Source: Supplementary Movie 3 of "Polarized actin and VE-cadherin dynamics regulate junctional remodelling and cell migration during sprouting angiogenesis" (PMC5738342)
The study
The authors study how endothelial cells, which line blood vessels, handle their cell-cell junctions while they migrate, using human umbilical vein endothelial cell (HUVEC) cultures, rodent retinas and sprouting assays.

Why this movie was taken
It is part of the scratch-wound experiments, to follow a junction protein and an actin regulator in the same live cells. A confluent HUVEC layer was scraped and filmed by spinning disc microscopy. No drug is mentioned. EGFP-p20 (green) tags part of the ARP2/3 complex, which builds branched actin networks. VE-cadherin-mCherry (red) tags the endothelial cell-cell adhesion protein. Layout: left EGFP-p20, middle VE-cadherin-mCherry, right merged; the top row is the overview and the bottom row the cropped area (white box). Clocks are hh:mm; in the last frame the overview reads 03:44 but the crop reads 02:34, so the rows do not end on the same time. Scale bar 20 µm in the top row. Brightness differs between cells. The frames shown do not mark the wound edge.

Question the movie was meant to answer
How do the VE-cadherin and EGFP-p20 signals at cell borders change over time, and how do they relate to each other in place and time, as cells migrate after a scratch?

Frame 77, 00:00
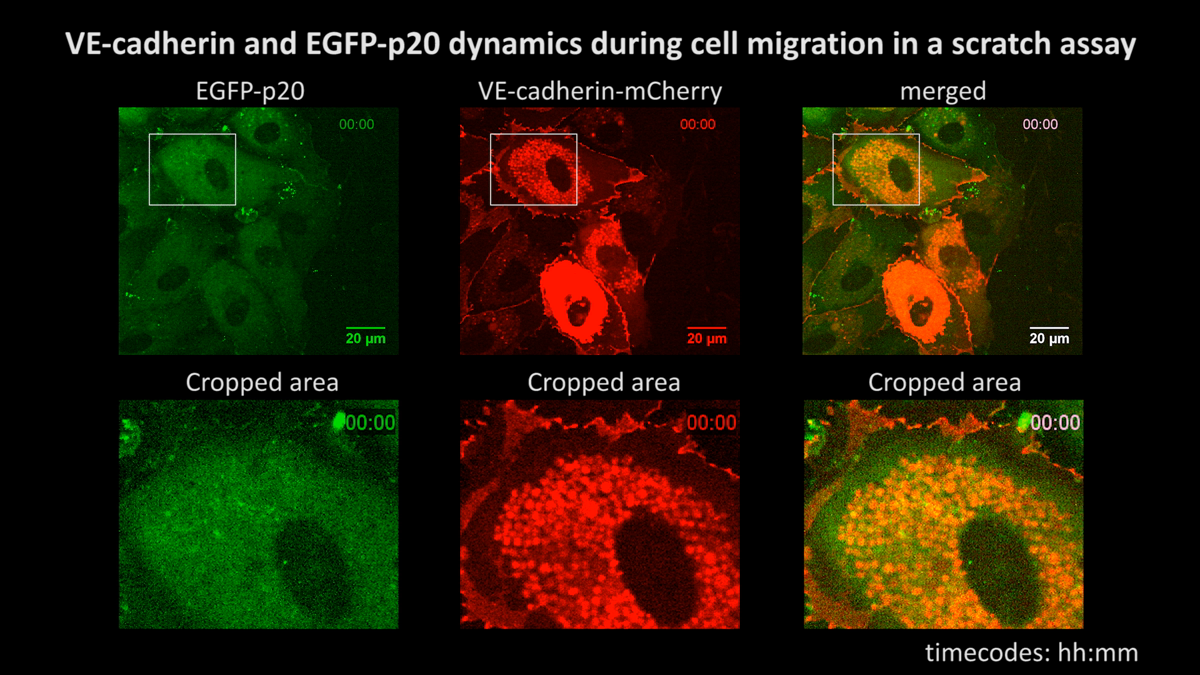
These endothelial cells form a monolayer held together by VE-cadherin, whose molecules bind across the border to those of the neighbouring cell and couple through catenins to actin. The p20 subunit reports where ARP2/3, which nucleates branched actin, gathers. Scraping gives the sheet free space to move into, so cells must change shape and slide past each other without letting go. In other endothelial work, ARP2/3 drives small (1-5 µm), short-lived lamellipodia where VE-cadherin is sparse, and the resulting membrane overlap seeds new adhesion (PMC7815704). Following both proteins in the same cells tests whether they alternate or coincide at borders.

At the start, the cells are still joined, but their junctions differ. The border above the boxed cell carries VE-cadherin as broken, jagged segments with wider patches, suggesting a junction being remodelled, while some neighbours share thinner, more continuous lines. EGFP-p20 is mostly diffuse in the cytoplasm and low in the nucleus. It forms no clear band along the upper border inside the box, but it does draw a thin line where the boxed cell's pointed front meets the cell at the wound side, so ARP2/3 is already locally concentrated there. The boxed cell also holds many round VE-cadherin-mCherry bodies around its nucleus, probably secretory or endolysosomal stores enlarged by overexpression; this pool should not be read as adhesion. The dark side beyond the cells may be the wound, though unlabelled cells could also lie there.

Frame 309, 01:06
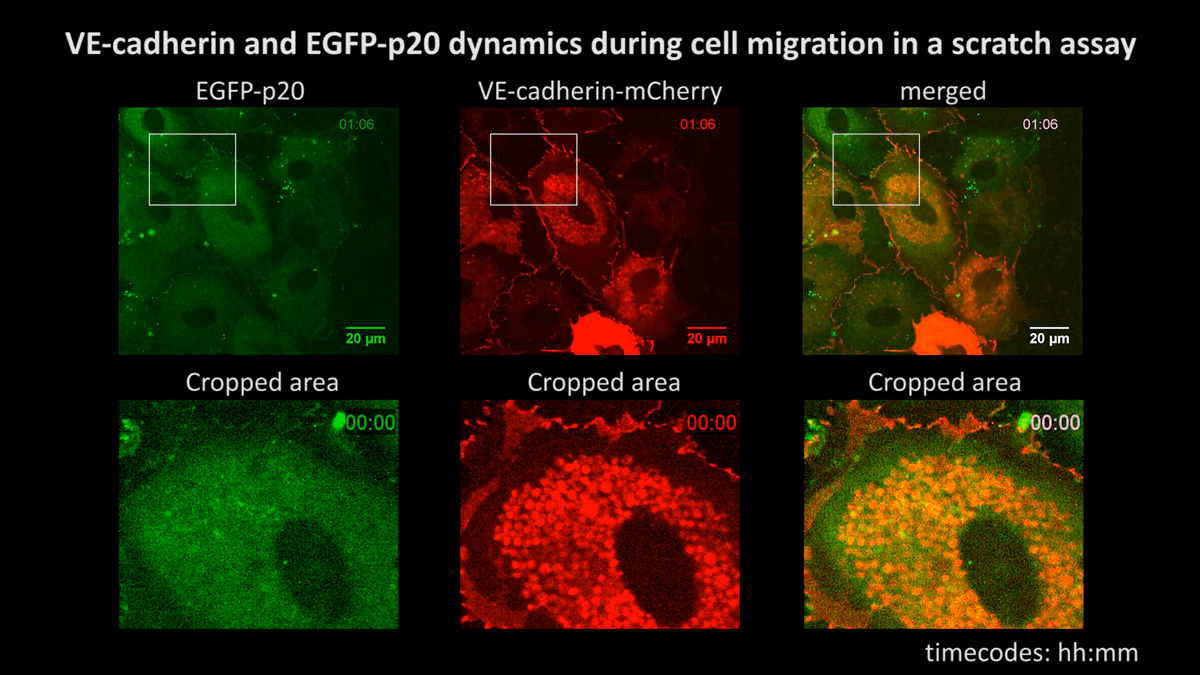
The sheet is now moving, and the boxed cell travels obliquely: its nucleus shifts about 24 µm, some 12 µm toward the wound but about 20 µm along the margin, largely leaving the box. Granules stuck to the substrate stay within about 1 µm meanwhile, so this is cell movement, not stage drift. The authors' outline of the original margin confirms that the dark side suspected earlier is the cell-free space, and front cells spread past it.

The movement strains contacts. VE-cadherin stays at most borders, but the boxed cell's rear and wound-facing edges come to carry short, finger-like spikes, while following cells share long, interrupted lines. In other endothelial work, such discontinuous junctions attach to the ends of stress fibres (PMC2845098), so tension between moving neighbours is a probable cause. From about 00:42 contact is lost locally: an opening of roughly 100 µm², as dark as the wound, forms where the boxed cell, the cell above and a wound-edge cell meet, and it is still there at 01:06.

EGFP-p20 remains mostly diffuse, but thin, angled lines of it mark the boxed cell's rear border at 00:34 and again at 01:06, so ARP2/3 does gather at junctions, locally and briefly. The crop is still held at 00:00, so how this relates to VE-cadherin cannot yet be followed closely.

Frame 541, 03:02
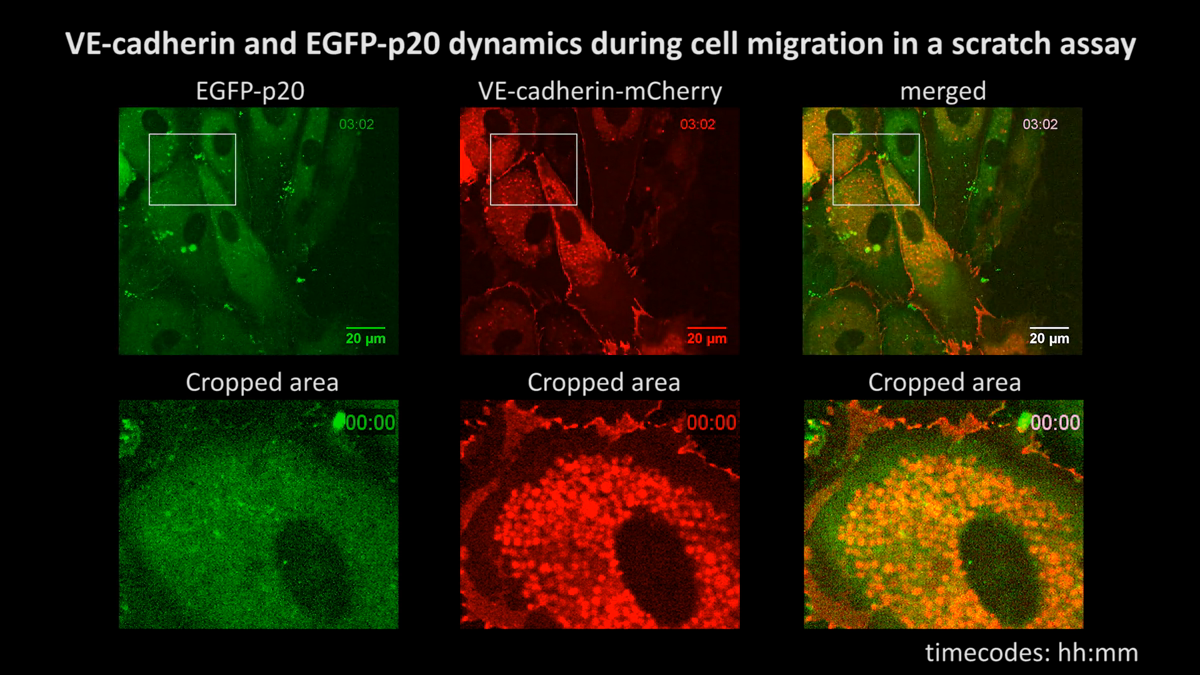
The sheet tears open locally and then reseals as it moves. The small opening of 01:06 grows into a cell-free hole of about 540 µm², roughly 30 by 35 µm, by 01:46, baring granules left on the substrate, and is filled again by about 03:00. The VE-cadherin spikes on the boxed cell's wound-facing edge disappear as the hole reaches that edge, so this contact really is lost; probably the wound-edge cells moved on faster than the cells behind could follow. EGFP-p20 lines the rim of the cell above as it spreads into the hole, clearest at 01:38-02:04. Branched actin driving a closing lamellipodium would explain this, although nothing here blocks it as a test.

The boxed cell meanwhile changes from a broad oval into a long wedge. Its nucleus first slips back about 10 µm from the wound by 02:04, then the body narrows and reaches forward again, leaving a tapered tail. The upper-left neighbour advances about 35 µm, and a follower's nucleus comes up almost level with the boxed cell's, so neighbours change position rather than moving as a rigid block. Lateral crowding and rear contraction could both shape the tail.

Elsewhere VE-cadherin remodels without loss: the spiky rear border is smooth and curved by about 02:04, when a p20 arc follows it, and is then drawn out along the tail, while jagged, branched patches persist near the leading part.

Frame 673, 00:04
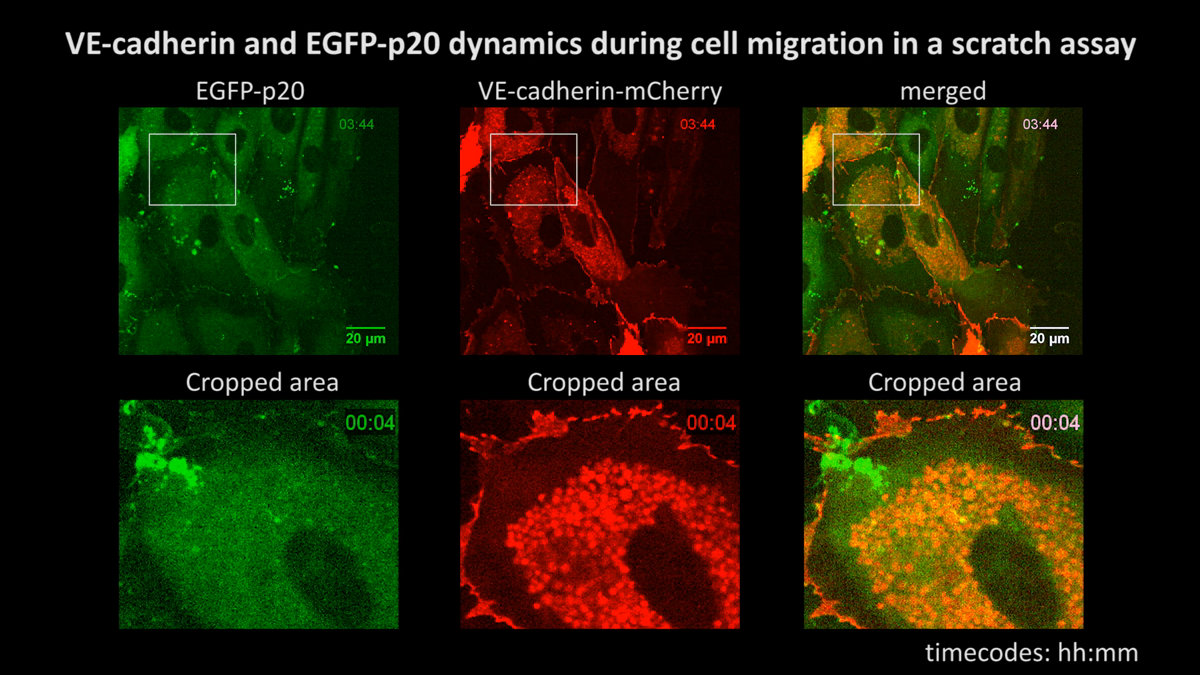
The boxed cell, now wedge-shaped, becomes a leader: between 03:02 and 03:44 its front spreads a broad, thin lamella about 25 µm farther into the wound, with faint VE-cadherin through it. EGFP-p20 flashes at its front about 03:34, as expected of a protruding edge, and at 03:18 p20 also outlines the tip of the adjacent wound-edge cell. The follower keeps moving up beside it, and a strongly labelled neighbour pushes in from behind the lamella, so VE-cadherin contacts there converge into bright, jagged lines. The cells are still trading positions.

The close view then returns to the start and resolves a faster process. Within four minutes the broad VE-cadherin bands along the boxed cell's left side narrow to a thin line, so overlaps there probably collapse, while its upper border bows outward: the coarse zigzag becomes an arc of short segments, and the vesicle-free rim beneath widens by roughly 2 µm. Probably the rim spreads and existing clusters are reshaped under local pushing and pulling; a focus change could add to this.

EGFP-p20 shows no continuous band along this arc. Bright, lobed p20 accumulations appear at the corner facing the upper-left neighbour at 00:03 and contain little VE-cadherin, but by 00:04 thin p20 lines outline a rounded fringe beside them. A ruffling protrusion of the neighbour and mobile aggregates are both possible.

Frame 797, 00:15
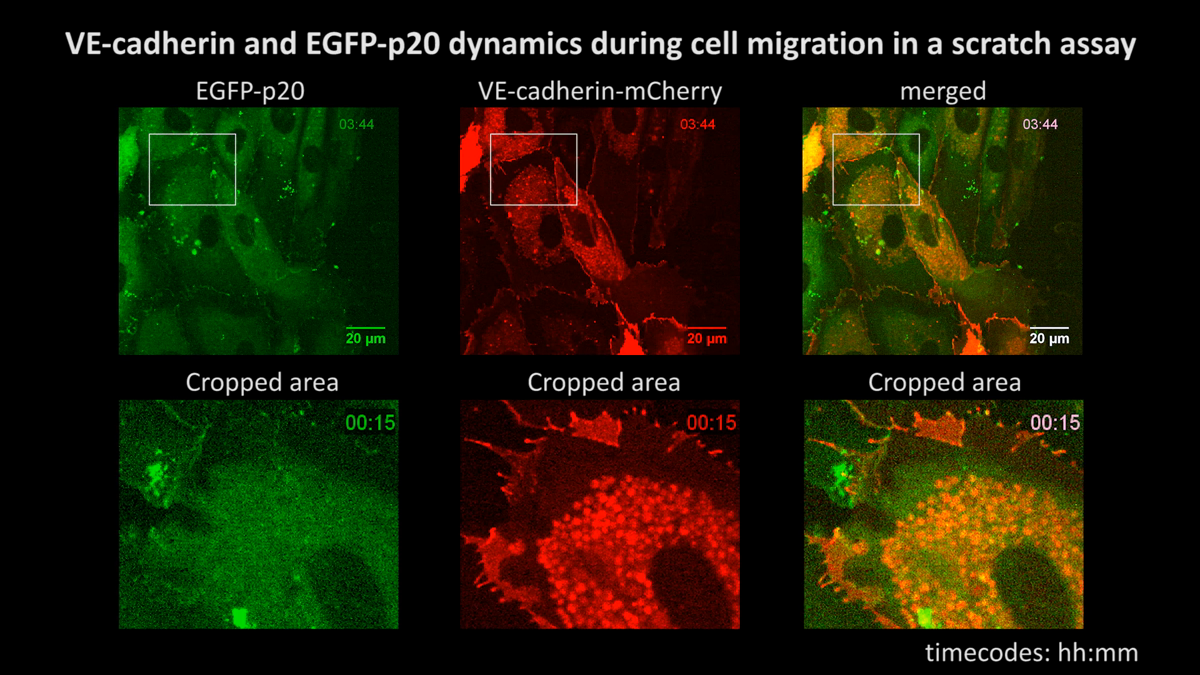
The cell above probably pushes a small sheet over or under the boxed cell, and VE-cadherin fills the new overlap. At 00:06-00:07 EGFP-p20 draws a thin arc along the inner margin of the patch on the upper border, with dim VE-cadherin spreading right up to it; the patch grows from about 29 µm² at 00:05 to 42 µm² at 00:08. The arc is already gone by then, while the plaque remains at around 40 µm² until about 00:14. ARP2/3 is thus at the edge only while the overlap grows, and adhesion outlasts it. This fits the one-to-several-minute, ARP2/3-driven lamellipodia described elsewhere in endothelium (PMC7815704). The border beside the plaque breaks into short spikes pointing across it, probably where actin bundles pull.

The boxed cell's body also moves about 5 µm away from its left border, and VE-cadherin contacts there are recast rather than lost. The thin line along that side broadens by about 00:09 into a plaque, which by 00:15 is a spiky sheet several micrometres across. Granular EGFP-p20 gathers near the lower left border at 00:07-00:08, but it forms no clear edge to that plaque.

At the upper-left corner p20 outlines a rounded fringe from about 00:07 to 00:14, following a dim triangle of VE-cadherin. A junctional protrusion of the neighbour now explains this best, although bright granules inside it may be separate.

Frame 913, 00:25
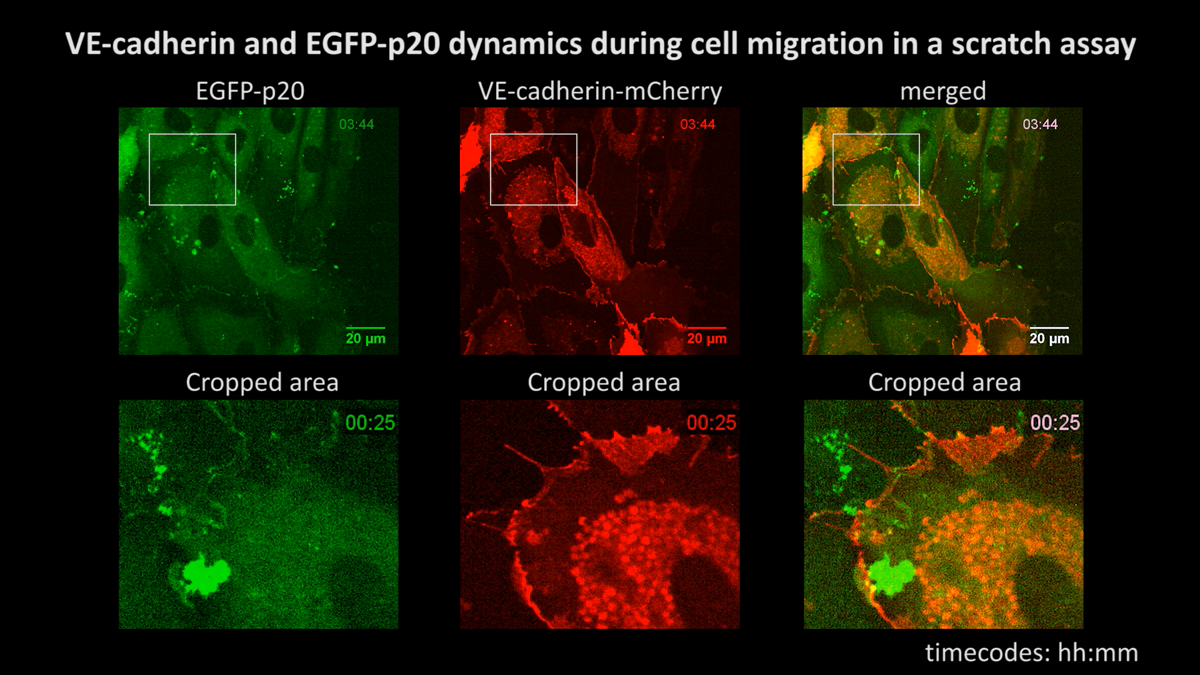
The upper contact now grows in pulses, each marked by ARP2/3 at its edge. At 00:17 EGFP-p20 forms a complete arc along the plaque's inner margin with dim VE-cadherin just behind it, and the plaque grows from about 37 µm² at 00:16 to 67 µm² at 00:18. The arc has faded by 00:18; the margin becomes toothed and the plaque shrinks to about 50 µm² by 00:20. A second p20 arc at 00:23 edges a fresh dim lobe, and the plaque reaches about 77 µm² by 00:25, having lengthened from about 8-9 to nearly 15 µm. Protrusion followed by partial retraction and clustering would explain each round; zebrafish junctional lamellipodia oscillate with a similar period of about 6 minutes (PMC6119192).

The boxed cell keeps pulling its body away from its left-hand neighbour, by another 5 µm. The spiky plaque on that side persists until about 00:20, then condenses by 00:22-00:23 into a narrow line, while VE-cadherin-bearing strands stay stretched toward the neighbour at the corner. Loss of membrane overlap under rear tension would explain this. From about 00:18 a strong p20 line also traces the upper-left neighbour's edge up to this corner.

A bright, lobed p20 accumulation, poor in VE-cadherin, appears at 00:22 just inside the narrowed junction and spreads from about 7 to 37 µm² by 00:25, when VE-cadherin beside it begins to broaden. It could be an ARP2/3 burst where overlap was lost, or a mobile aggregate.

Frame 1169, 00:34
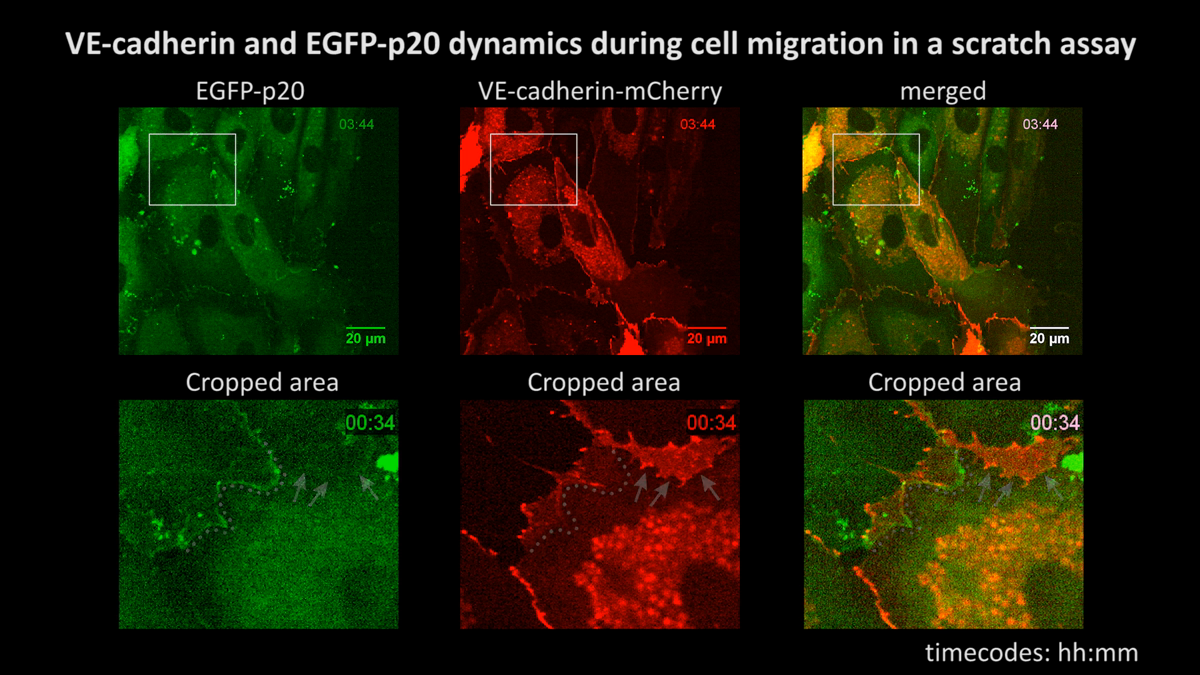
The neighbour to the upper left probably extends a thin sheet over or under the boxed cell, and VE-cadherin spreads through the overlap behind its edge. EGFP-p20 forms a thin, angular line on the boxed cell's side of the contact, which the authors trace at 00:26 and 00:34. Between this line and the outer border, the sparse VE-cadherin strands become a dim, continuous plaque by 00:34. ARP2/3 thus sits at the plaque's margin rather than throughout it, as expected if branched actin pushes the edge while adhesion forms behind. The image cannot settle which cell owns the sheet.

The older upper plaque has one more faint p20 arc at 00:28-00:29 and enlarges again by 00:30, then goes from smooth-edged to spiky by 00:32-00:34. Its arrowed margin now lacks a p20 line, so protrusion there has probably stopped and actin bundles may be pulling the adhesion into spikes.

On the left border the lobed p20 accumulation, largest at 00:25, spreads across the junction at 00:26 and is gone by 00:28. VE-cadherin follows it: a fuzzy fringe spreads over the border at 00:26, becomes a comb of fine spikes by 00:27-00:28 and condenses into a dense bar by 00:29. A brief ARP2/3-driven protrusion that left new adhesion is therefore the better reading there, though its unusual brightness is unexplained. Similar bright clumps elsewhere at 00:32 show no such fringe.

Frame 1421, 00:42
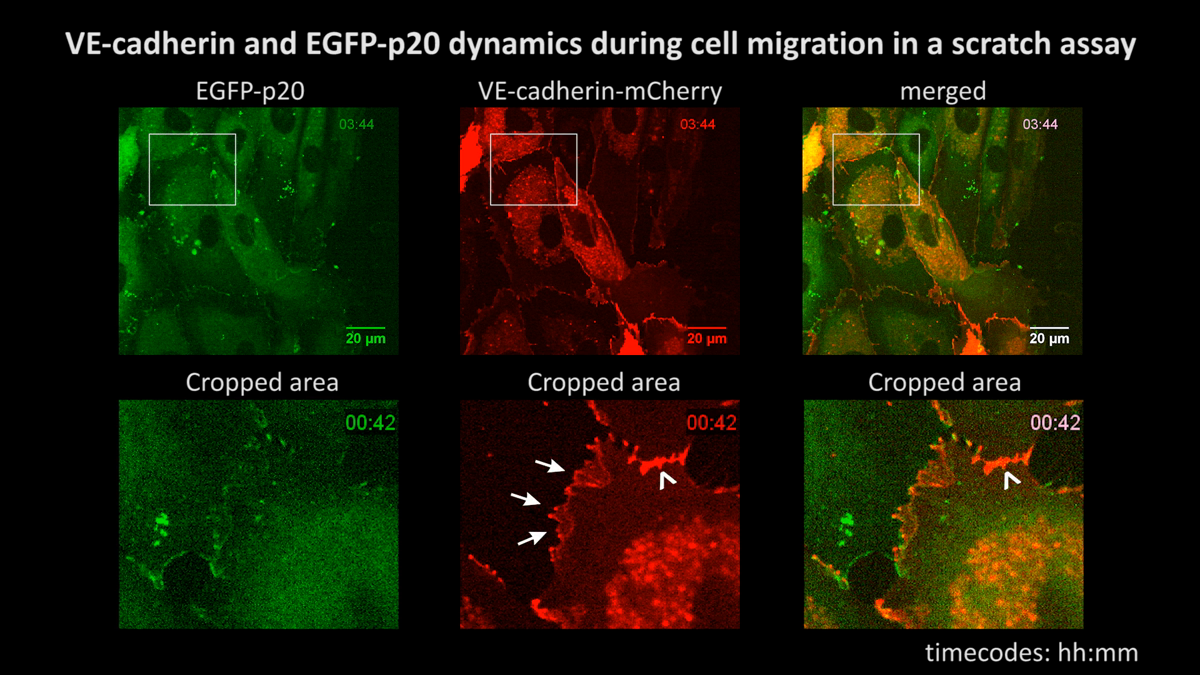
The overlaps made earlier are now collapsing, and VE-cadherin condenses as they do. The upper plaque, already spiky and without a p20 line, shrinks from about 80 µm² at 00:36 to about 30 µm² at 00:41 and ends as a dense, toothed bar 2-3 µm deep. The newer plaque follows: its inner p20 line draws back toward the outer border and splits into two small loops by 00:38-00:39, then largely fades by 00:40-00:42. VE-cadherin there gathers into the comb of short spikes the authors arrow. Protrusion has thus probably stopped, letting actomyosin pull the overlap back and cluster its cadherin, though endocytosis could also remove some.

Contact is lost at two places beside these contracting junctions. At the lower corner, the beaded VE-cadherin line breaks by 00:36-00:37 and its ends part around a rounded area, dark in both channels, that grows to about 7-8 µm. EGFP-p20 lines the neighbour's rim, perhaps an early attempt at closure. At the wound-ward end of the upper bar, a second dark area opens between 00:40 and 00:41, within a single minute, with fine VE-cadherin strands left across it. Such a sudden split, just as the bar reaches its densest, suggests tension exceeded local adhesion; this is the opening already seen in the overview from 00:42.

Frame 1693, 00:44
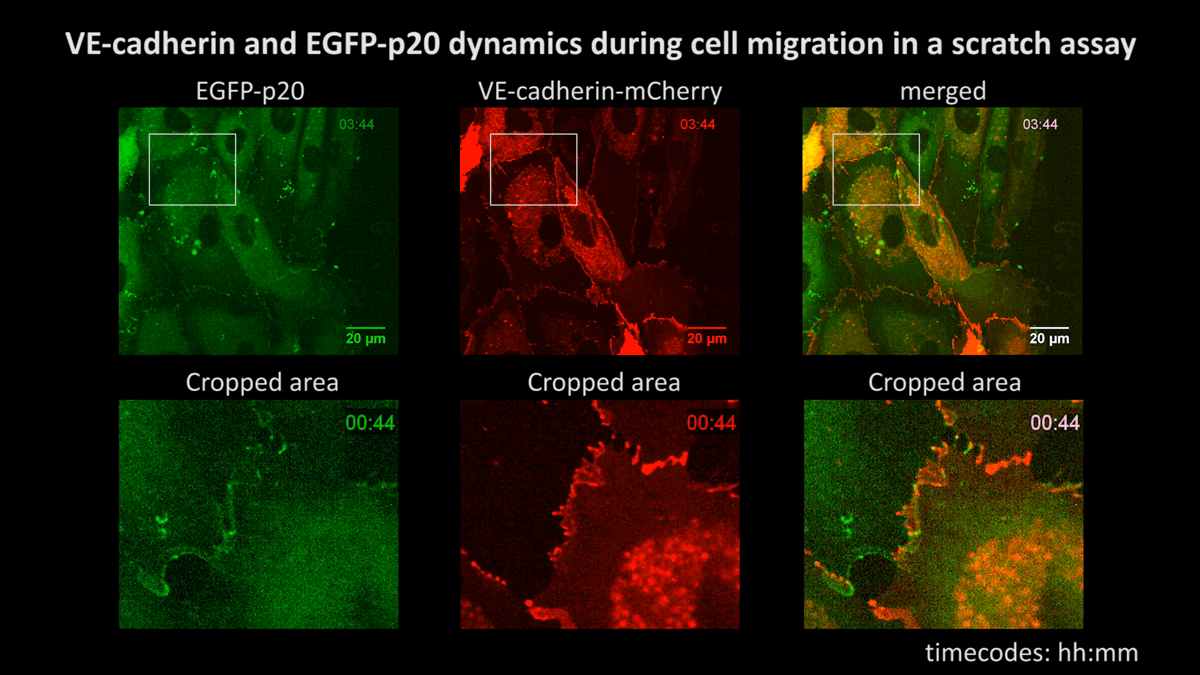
ARP2/3 probably begins to reassemble along the VE-cadherin comb, on the border where overlap had just collapsed. The authors outline this stretch at 00:43, when EGFP-p20 is only faint and patchy there; by 00:44 it forms a thin, looped line several micrometres long just inside the spikes, where VE-cadherin is sparse. That placement fits a new local protrusion starting between separated adhesion clusters, as described in other endothelial work. With only one time point, and p20 edges looking crisper throughout the crop, a focus change could contribute. VE-cadherin itself changes little: the spikes persist, so no new plaque has formed yet, and the upper bar thins slightly without a p20 line beside the second gap, which stays open.

At the lower corner, the gap also stays open, but p20 now traces its rim almost continuously. Beside it, the small p20 loop under the beaded VE-cadherin line widens to about 5 µm while its tip moves only about 1 µm, so it spreads mainly across the junction onto the adjacent cell, with a trace of VE-cadherin inside. Both placements suggest that the upper-left neighbour is protruding where contact is weak.

